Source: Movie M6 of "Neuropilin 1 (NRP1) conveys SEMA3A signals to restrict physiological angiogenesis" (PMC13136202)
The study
The authors test what the receptor NRP1 and the secreted guidance cue SEMA3A do in blood vessel growth, using zebrafish embryos and cultured human umbilical vein endothelial cells (HUVECs).

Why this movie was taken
It belongs to the cell culture part, where HUVECs are grown mixed with human embryonic kidney (HEK) 293T cells that are either mock transfected or express SEMA3A. Movies M5 and M6 are cited together for this assay; from the order, this one is probably the SEMA3A-expressing co-culture, but neither the caption nor the frames say so. HUVECs express GFP (green). Nuclei are labelled with the cell-permeant dye Hoechst 33342, apparently shown in red; a nucleus without green may belong to a HEK cell or to a dim HUVEC. Single panel, 54 frames. The frame interval, total duration and scale are not given.

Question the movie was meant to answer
How do HUVECs behave over time next to the HEK cells, in position, spread area and cell division, and does this depend on whether the HEK cells make SEMA3A?

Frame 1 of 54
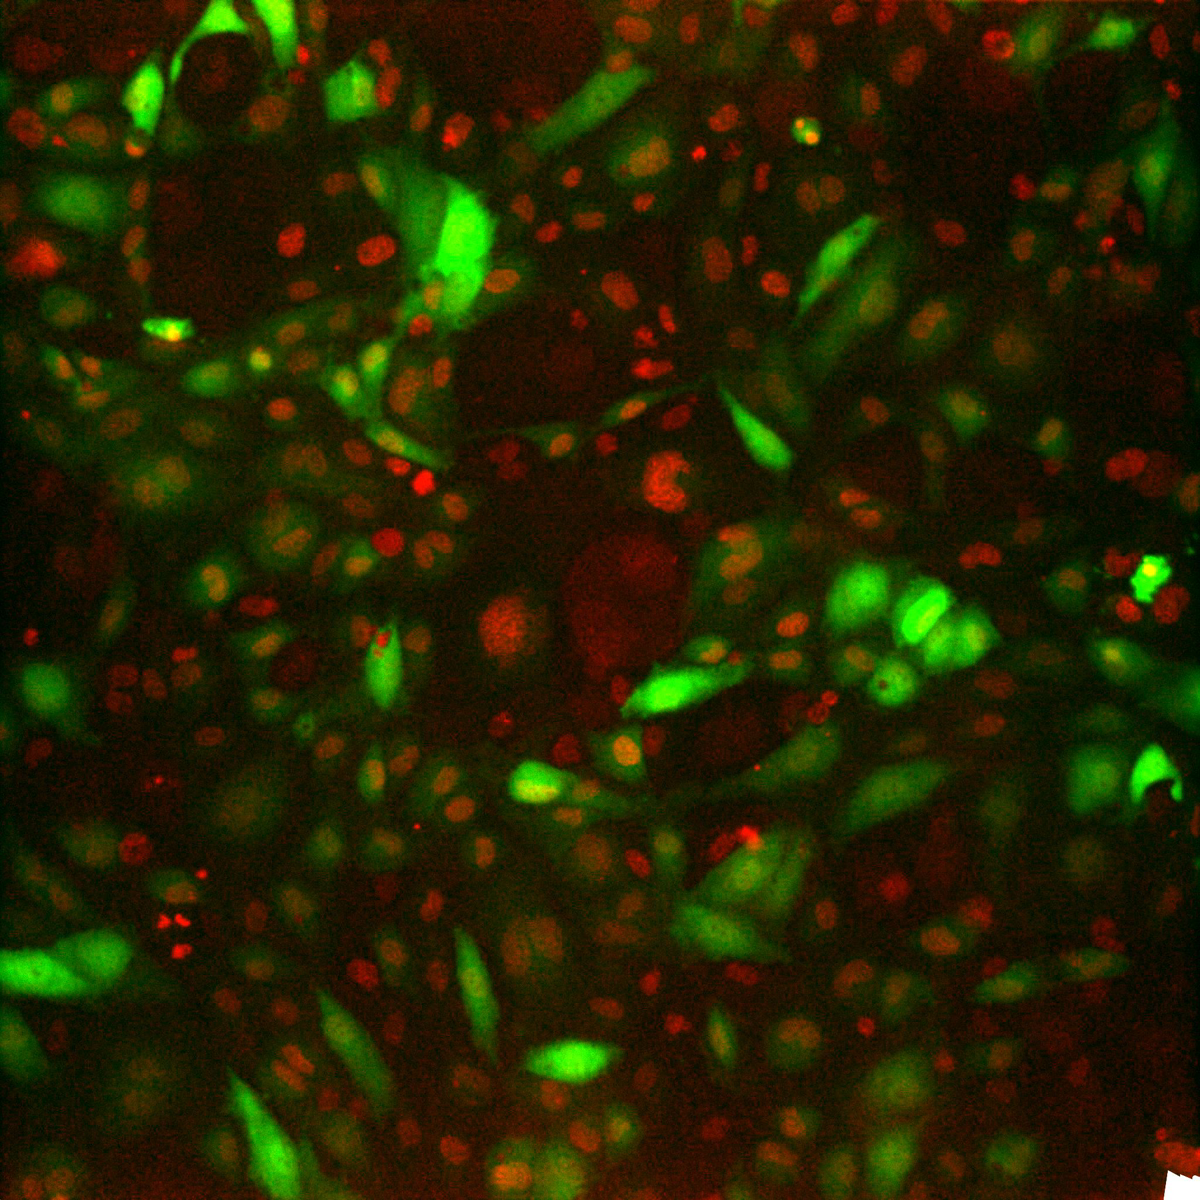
This is a mixed monolayer in which HUVECs, marked by GFP, share the substrate with HEK 293T cells that probably secrete SEMA3A. Endothelial cells normally spread and crawl by coupling actin to integrin adhesions, while cadherin junctions hold neighbours together. In other work on endothelial cells, SEMA3A binds NRP1, which signals through plexin-A1 and plexin-A4 to inactivate integrins and collapse the actin cytoskeleton (PMC6387194). A HEK cell making SEMA3A could therefore act as a local source that makes nearby HUVECs retract, shrink or move away; a mock-transfected one should not. The movie can test this through HUVEC position, spread area and division.

At the start, the HUVECs are attached and interspersed among many Hoechst-labelled nuclei with little or no GFP, some of them probably HEK. Their shapes already vary: many are broad, dim and flat, others are bright spindles, and one cluster is compact and rounded. GFP brightness reflects both expression and cell thickness, so a bright cell is not necessarily a contracted one. A few small, intensely bright cells and compact, fragmented-looking chromatin suggest some death or mitosis, which one frame cannot separate. Very large or lobed nuclei suggest some polyploid cells. Most small GFP-negative nuclei have HUVECs close by, but several rounded GFP-poor territories already have sharp HUVEC borders, some around large, faint nuclei. They formed before the movie began, so repulsion cannot yet be told from simple occupation of space.

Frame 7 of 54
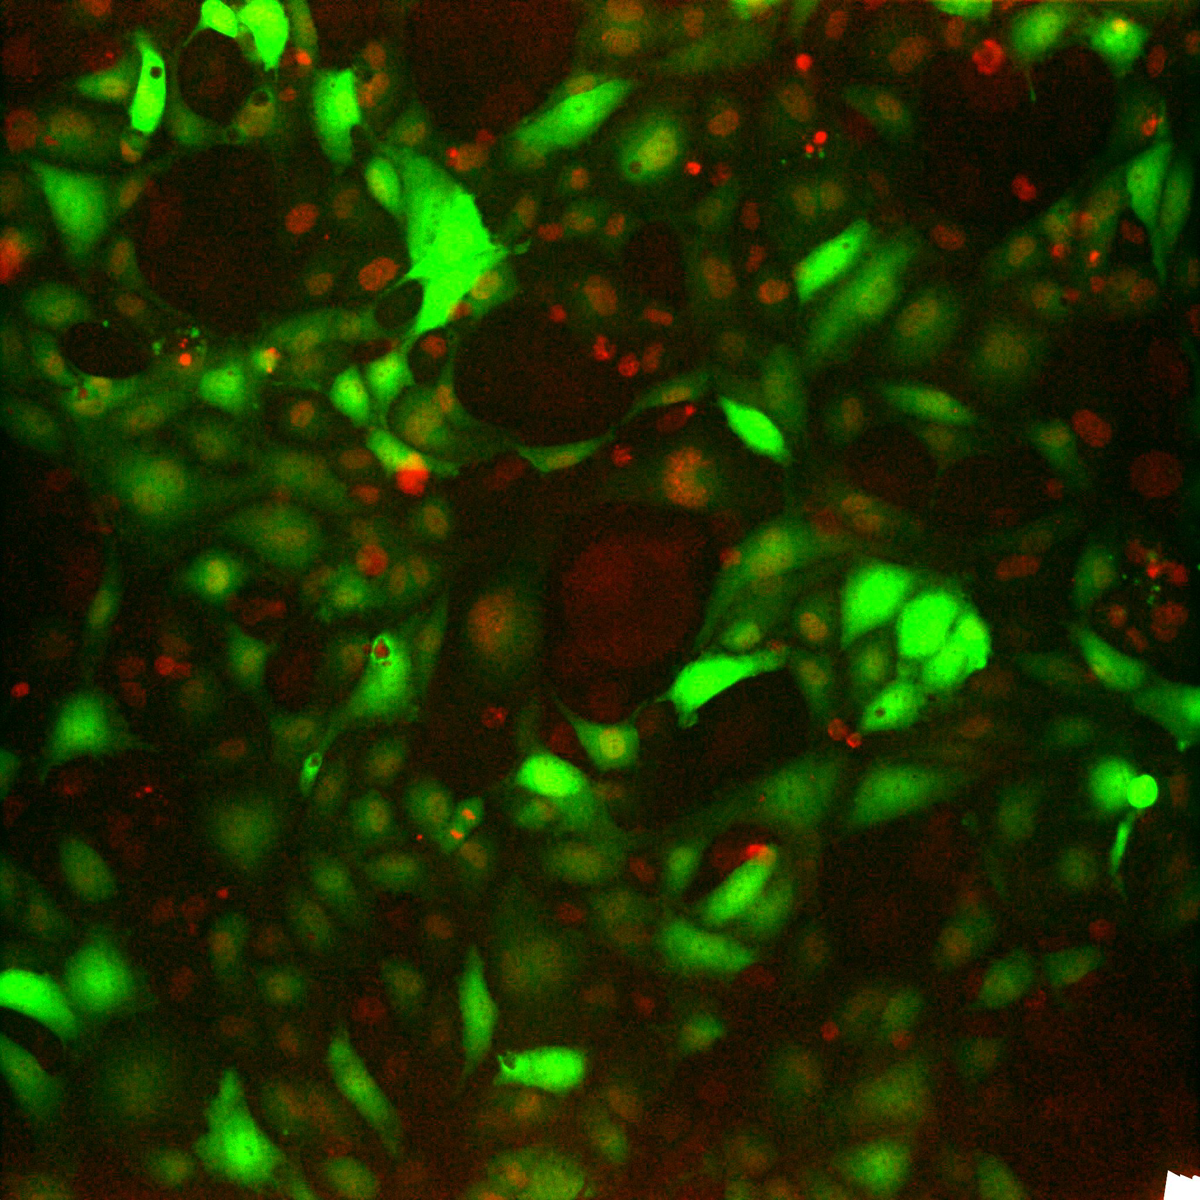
The HUVECs are remodelling but not collapsing as a population: over these frames some divide, some spread and others die. Near the lower margin, a broad GFP-positive cell condenses its chromatin, forms a metaphase bar and separates it in successive frames; a smaller, dimmer one nearby then goes from bar to two masses in one frame. So the endothelial cells are cycling. A spindle cell in a lower corner broadens into a triangle, and the compact cluster keeps its contacts while its outer margin stays spiky with small protrusions, suggesting working adhesions.

Against this, three small, intense GFP cells each lose their GFP within one frame, leaving puncta and compact Hoechst bodies. That favours death, probably late apoptosis with membrane rupture, over the mitosis left open for them earlier. A crescent-shaped cell contracts to a ball, leaving a thin trailing tail, as in de-adhesion or early death, though mitotic rounding is not excluded.

The GFP-poor territories seen at the start persist and look sharper as the GFP signal rises. Some hold only large, faint nuclei, so they may be occupied by big HEK cells; repulsion or simple physical exclusion could explain them. GFP rises almost everywhere, with a marked step at the start, so brightness cannot be read as contraction.

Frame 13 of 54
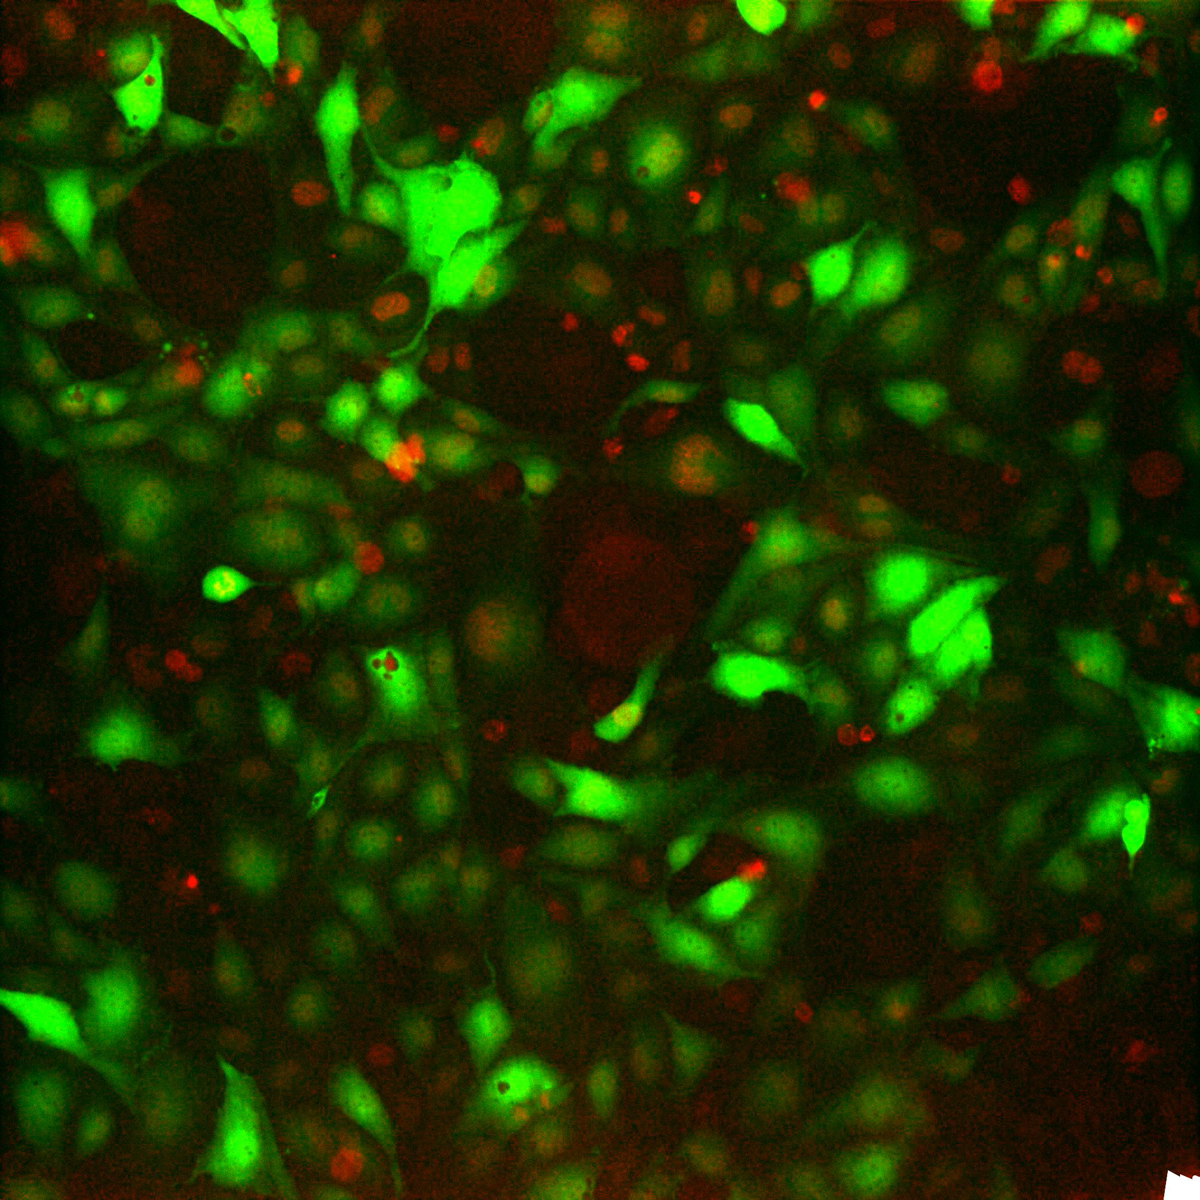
The HUVECs are actively exchanging adhesions, with retraction and re-spreading occurring side by side, and they are still dividing. Near the lower margin, a dim HUVEC brightens, forms a metaphase bar and becomes two daughters one frame later; by the end they are already flattening. Beside the giant faint nucleus, a tented cell gives up its lateral arm and becomes a spindle in the last two frames or so. The bright neighbour across the GFP-poor gap withdraws its long tip and shortens toward the compact cluster. The thin cells edging another such territory also pull apart. Yet a nearby cell spreads into a wedge, and a cluster cell elongates. This mixture suggests local actomyosin contraction and adhesion turnover; SEMA3A may contribute, but retraction is not universal.

Some spread HUVECs now hold Hoechst-positive bodies in GFP-excluding pockets, probably engulfed apoptotic debris, though overlying fragments are possible. One first had a notched edge, then broadened around its pocket.

A flat cell contracts into a bright, short-tailed ball late in the interval. Its Hoechst signal has brightened and condensed, so it is probably rounding for mitosis. The earlier ball remains intact and becomes elongated and two-lobed, weakening the case for immediate death, but division is unproven.

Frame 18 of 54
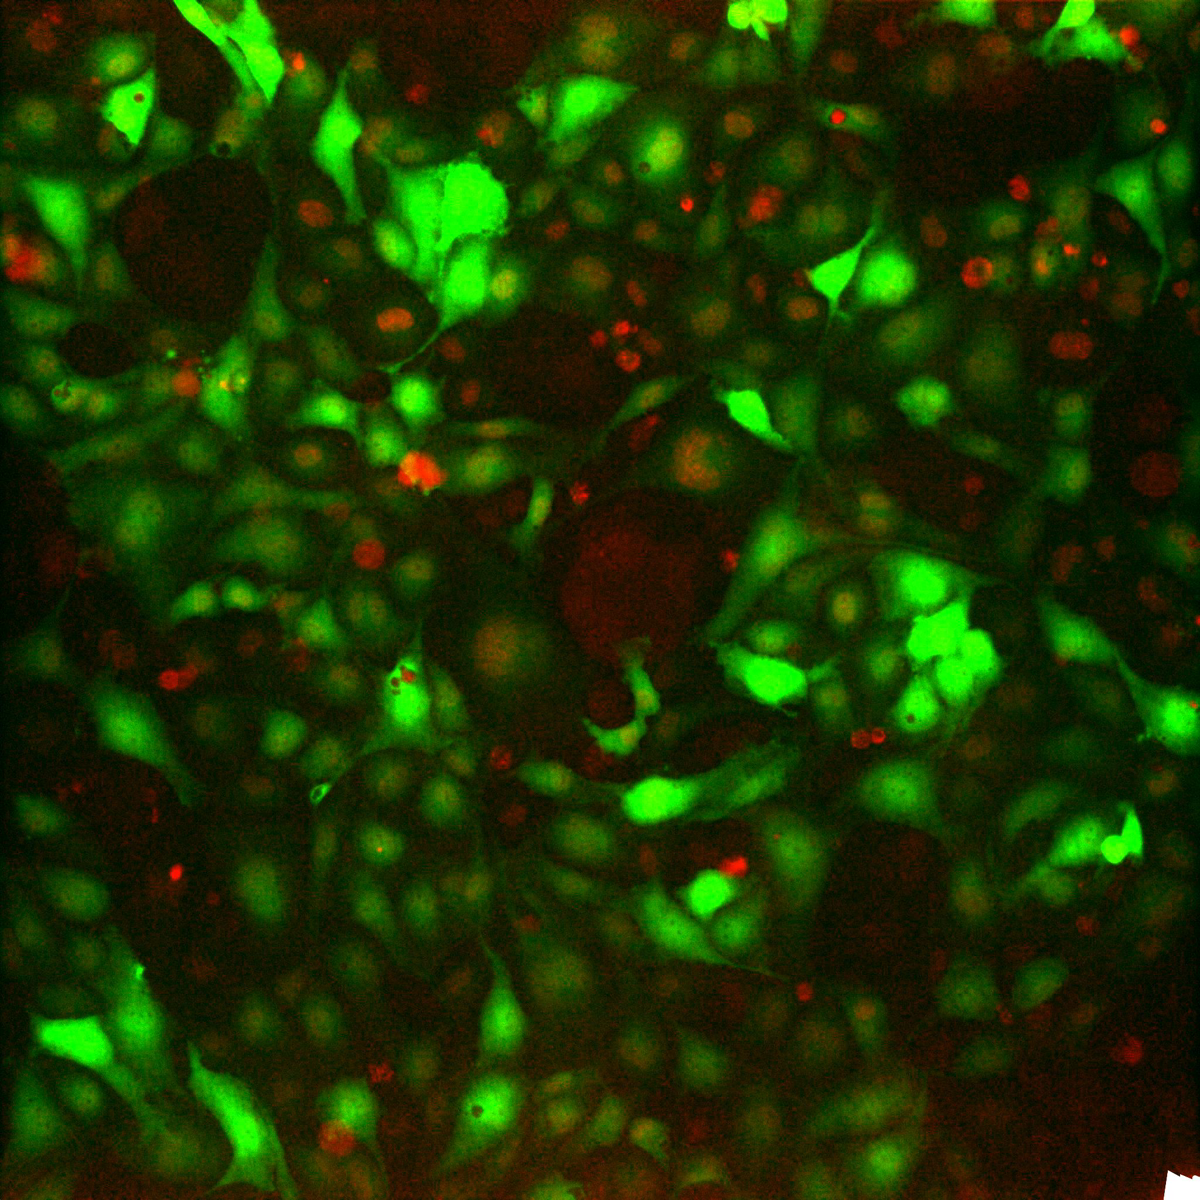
Two HUVECs complete mitosis here and quickly rebuild their adhesions, so the endothelial cells are still cycling amid the HEK cells. The spindle beside the giant faint nucleus rounds up, its Hoechst-labelled chromatin condenses into a bright bar like a metaphase plate, and one frame later it is two daughters with separate chromatin masses. By the end they have flattened and put out irregular protrusions, together curving along a GFP-poor territory. The short-tailed ball divides about one frame earlier, and its daughters separate and flatten. Both cells had contracted just before, as mitotic cells do when they release adhesions and stiffen their cortex. Daughters that spread within about two frames show that any repulsive signal here does not block re-adhesion.

HUVECs probably also clear dead neighbours. In the upper part of the monolayer, a compact Hoechst-bright body lies bare beside a dim HUVEC; one frame later a rim of GFP encircles it, and it then moves with the cell. Apoptotic debris is a known endothelial cargo (PMC4859537), and this sequence looks like uptake, though a cell merely wrapping over the body is possible.

Elsewhere remodelling stays mixed: the compact cluster reshuffles without dispersing, while a nearby flat cell shrinks and becomes knobbly. The older two-lobed ball changes shape without visible chromosome segregation, so its fate remains open.

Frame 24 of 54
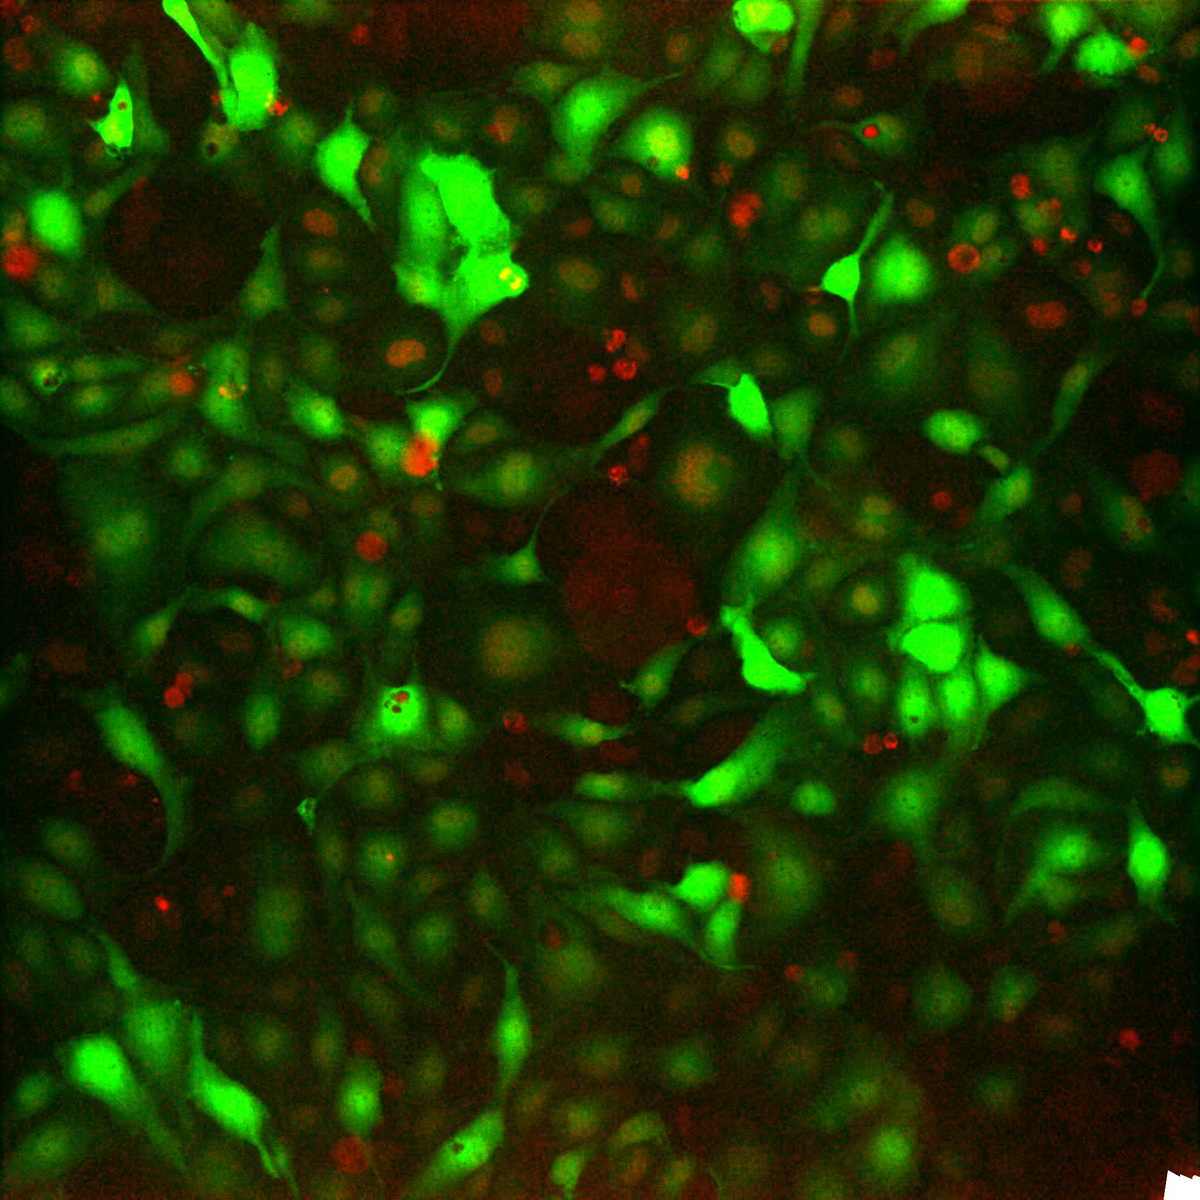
The HUVECs are now mostly crawling and re-spreading rather than pulling back, while both GFP-positive and GFP-negative cells go on dividing. The two daughters born beside the giant faint nucleus move apart along its border and elongate, so each has rebuilt its own adhesions and polarity. Nearby, a long cell moves toward its broad, dim lamella as its bright rear retracts, probably front actin polymerisation coupled to myosin-driven release of the tail.

In the lower part of the monolayer, a cell without visible GFP, probably HEK, condenses its chromatin, forms a bar and separates it into two plates over three successive frames. At the edge of the large upper cluster, a dim GFP-positive cell rounds and condenses its chromatin, which has begun to part by the end.

The bright cell across the GFP-poor gap pushes a new arm toward the giant-nucleus territory until it meets a neighbour. That weakens the case for strong repulsion there, though we do not know whether this giant cell makes SEMA3A. The compact cluster stays joined while one outer cell broadens into a wedge.

A ball with a bright lobe, the unresolved older one, re-spreads as a spindle with no visible division, arguing against death. Contraction persists locally: a tapered cell loses its tail and rounds up, possibly entering mitosis.

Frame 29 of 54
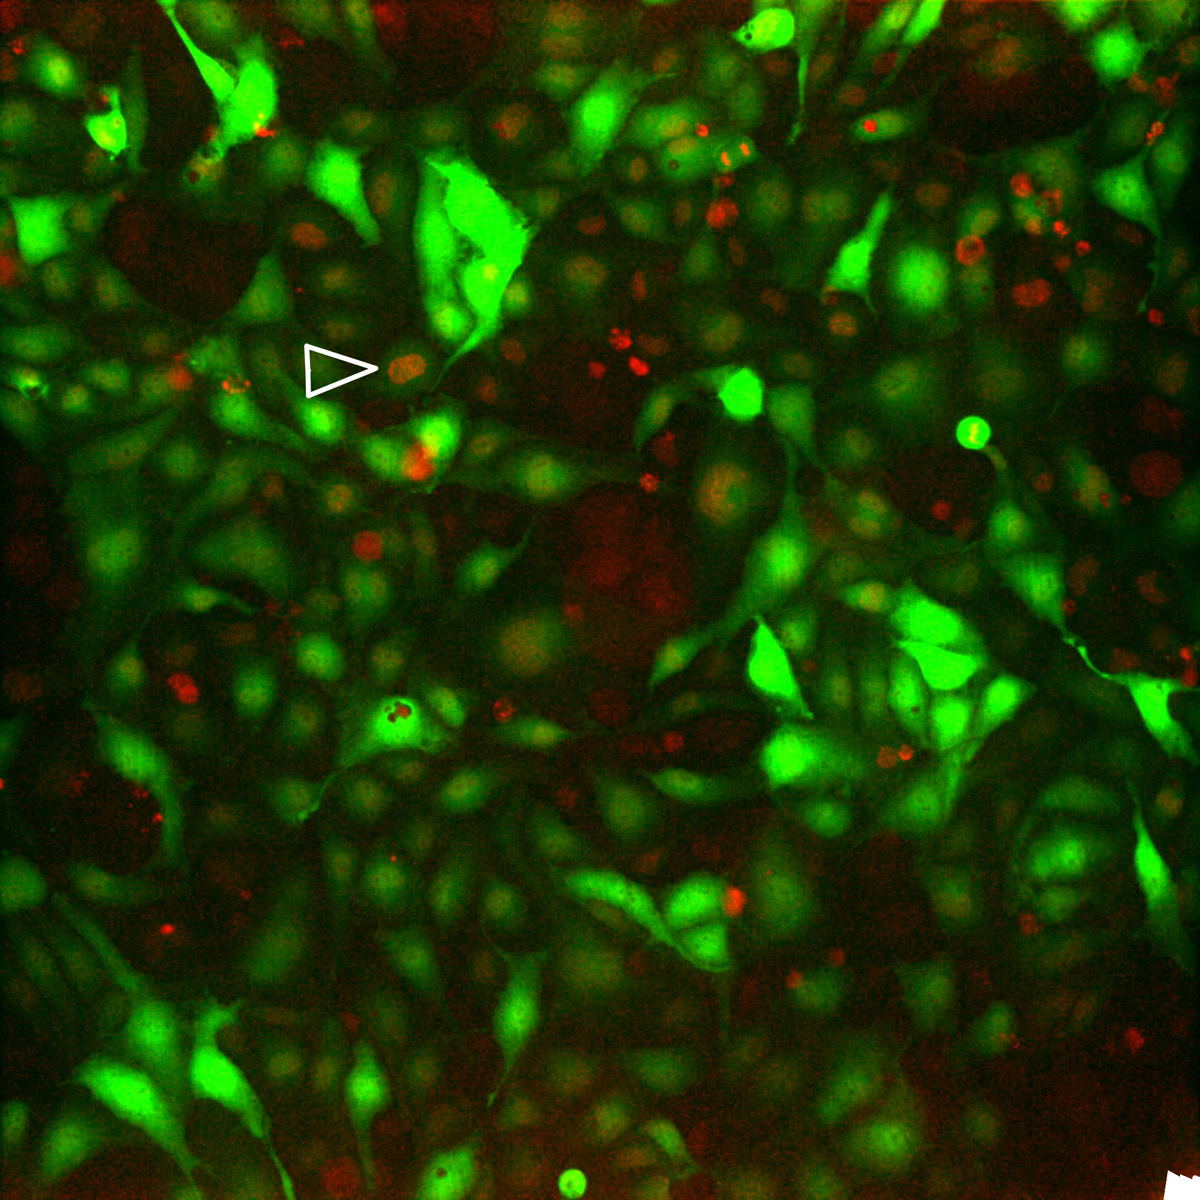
The HUVECs are still dividing, and mitotic rounding explains the sharpest contractions here. At the edge of the large upper cluster, the condensed cell splits by the next frame: one daughter sits as a small ball outside, the other lies against the bright cluster cells, and both lose their compact chromatin within about two frames. In the upper part of the monolayer, a broad cell next to a Hoechst-bright fragment rounds up and becomes two daughters, which flatten again within about two frames; a small GFP-dim cell touching them then separates its own chromatin into two plates. Another cell, probably the rounding one I suspected of entering mitosis, first becomes knobbly, as actomyosin-driven blebbing could cause. It then becomes a smooth ball whose Hoechst signal forms a metaphase-like bar, still unsplit. Other bright cells round up without visible segregation, so their fates remain open.

Among non-dividing cells, responses stay mixed. A small cell withdraws its long process and moves away from the giant nucleus, as repulsion or ordinary migration could produce, while a spindle on the opposite side keeps its place. The crawling cell loses its tail and opens a fan-like lamella, and the compact cluster stays joined.

An arrowhead now marks a GFP-dim cell whose nucleus was already two-lobed; its identity is uncertain, and it has not divided.

